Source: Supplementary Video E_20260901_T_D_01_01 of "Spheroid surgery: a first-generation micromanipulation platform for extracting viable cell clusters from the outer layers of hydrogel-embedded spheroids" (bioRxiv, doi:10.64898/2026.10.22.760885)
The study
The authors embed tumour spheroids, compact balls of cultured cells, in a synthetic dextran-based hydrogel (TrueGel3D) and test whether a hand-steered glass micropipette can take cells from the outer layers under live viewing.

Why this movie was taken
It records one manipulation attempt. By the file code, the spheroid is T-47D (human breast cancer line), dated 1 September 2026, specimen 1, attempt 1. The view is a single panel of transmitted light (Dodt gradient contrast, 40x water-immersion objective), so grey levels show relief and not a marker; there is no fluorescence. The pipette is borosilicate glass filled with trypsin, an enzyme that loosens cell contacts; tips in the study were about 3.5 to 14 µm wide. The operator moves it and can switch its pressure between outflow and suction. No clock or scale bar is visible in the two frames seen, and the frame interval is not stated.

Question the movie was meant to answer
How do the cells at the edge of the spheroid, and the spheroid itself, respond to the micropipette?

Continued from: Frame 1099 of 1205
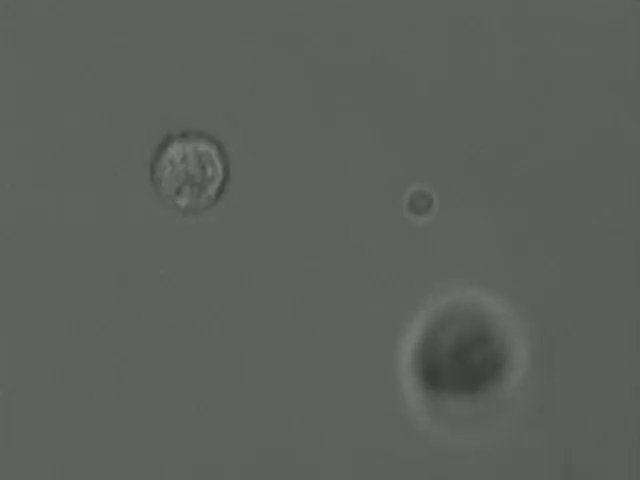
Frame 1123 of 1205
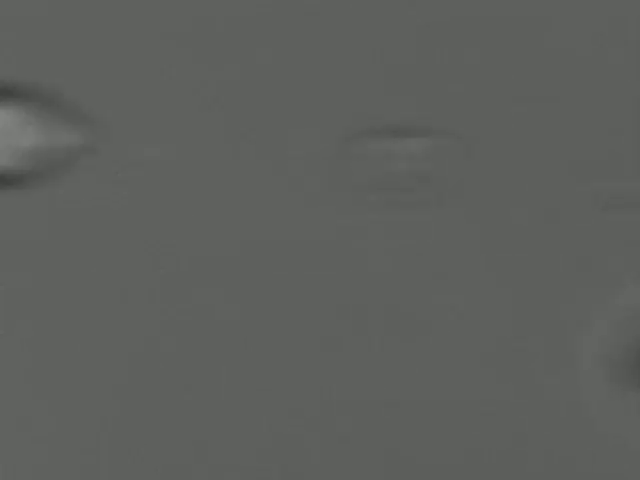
The separated T-47D cells remain stable, and the teardrop cell still has not rounded up. Until the view moves late in the interval, the released cell keeps its circular outline and the same granule arrangement, with no new bleb or leakage, as expected of a tensed cortex inside a membrane without a large tear. The probable partner and the small body hold their places beside it. All three then shift together with the view, so none is visibly being pulled or pushed. The released cell's late streaking is motion and defocus, not stretching.

The tapered body entering from the other side is most likely the teardrop cell, its point still facing the released cell. Its persistent taper fits a tether resisting cortical rounding, or a cortex too damaged or slow to recoil. No thread is visible between the two now, although this blur could hide one, so continuing tension is unproven. No pipette is recognisable, and viability remains untested.

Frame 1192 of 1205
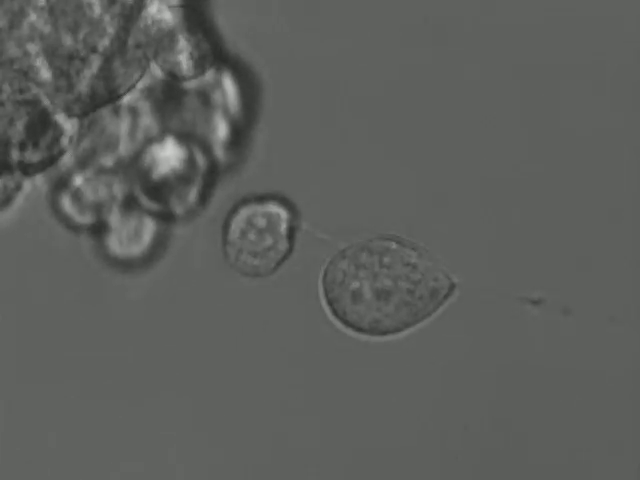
The spheroid has stayed together after losing the chain, with its damage confined to a loosened edge. Several rounded lobes still cling beside the dark cleft. As focus shifts, smooth granular outlines emerge, suggesting cells whose weakened contacts let cortical tension round them, although blebs are possible among the smaller lobes. None visibly detaches and the cleft does not spread, so surviving junctions probably still hold them, with no delayed dispersal by trypsin.

Just outside, the former spindle cell, now compact, and the much larger teardrop cell lie in line with the damage, marking the path of the pull. The smaller cell appears to lie about a cell diameter nearer the spheroid's lower lobe than when the chain was pulled out, so recoil may have drawn it back too, although the lobes are focused differently now. A straight strand leaves a corner of the smaller cell and seems to follow the teardrop's border toward its point, where the beaded thread continues outward. One strand may therefore span the chain, making secreted matrix or DNA stronger alternatives to a membrane tether. Its straightness and the lasting point fit residual tension, but neither cell now moves relative to the other. The strand to the spheroid seen during the pull is not resolved here, and viability remains untested.

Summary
In other work, T-47D spheroids are compact, with strong E-cadherin at the cell membranes (PMC13116449); such junctions couple to tensed cortical actin. Trypsin can cut exposed adhesion proteins; pushing and pulling load what remains. Times are frame numbers, as no clock is shown.

The spheroid first appears as a continuous, lobed edge (by 79). The pipette, probably releasing trypsin past a partial plug, parts the outer cells (by 229); one edge body enlarges into a pale dome, and a roughly cell-sized piece comes away as a teardrop (by 379). The damaged edge otherwise holds through further probing (529–679).

The next pull removes a short chain, which separates into a tip-held pair and a squarish cell still touching the large pale cell, probably the earlier dome (by 784). A beaded strand between pale cell and pair stretches (784–850). The pair travels with the glass (805), then separates, leaving one cell behind (850). With the pull gone, that cell first creeps back (850–877), then the strand springs shorter by about 40% (910–958). The cell stays whole and round (859–1123). The partner's later identification is only probable (1099). By 1192 the spheroid remains cohesive, with a cleft and loosened, rounded lobes at the wound and two chain cells beside it.

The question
The movie answers this partly. Edge cells separate at their contacts, some round up, and a few leave as a single piece or a connected chain (229, 379, 784). The spheroid is damaged locally but neither visibly collapses nor disperses (529, 1192). Cells also leave joined by an elastic strand, which pulls them back when the load ends (910–958). The pipette carries two cells away from the margin (805), yet at least one is left behind (850) and no recovery into a collection vessel is shown.

The roles of trypsin, suction and mechanical pulling cannot be separated: there is no control in this movie and pressure is not displayed. The lumen granules are present before the first contact (by 145) and reach no farther up the shank later, so they do not show aspiration. Smooth outlines argue against gross rupture in several cells, but viability was not tested.

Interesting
1. *A beaded strand links separated cells, stretches under the pull and recoils (784–958).* It could be a membrane tether, secreted matrix, or sticky DNA from damaged cells. Beaded threads also trail from pulled cells in a second T-47D attempt of the study, so this is not unique. Stretch and recoil are measured; the identity is uncertain, as is what released it. Membrane, matrix and DNA dyes, with DNase treatment, would distinguish these. Practically, such a strand could pull a harvested cell off the tip.

2. *The large pale cell was probably already swelling during the first entry (229–310), and keeps its point long after separation (1069–1192).* Residual strand tension could resist rounding, or a swollen, damaged cell may have lost cortical contractility. The lasting shape is clear; the cause, and the cell's identity with the early dome, are less certain. Laser-cutting the strand should allow recoil if tension holds the point; a viability dye and actin reporter would test damage.

3. *Contacts within the chain outlast its attachment to the spheroid, then fail in turn (784, 850).* This may reflect unequal adhesion, uneven trypsin exposure or pulling geometry. I am confident of the sequence, with low confidence in its cause. E-cadherin imaging during repeated pulls, using trypsin-filled and enzyme-free pipettes at measured force, would test it.

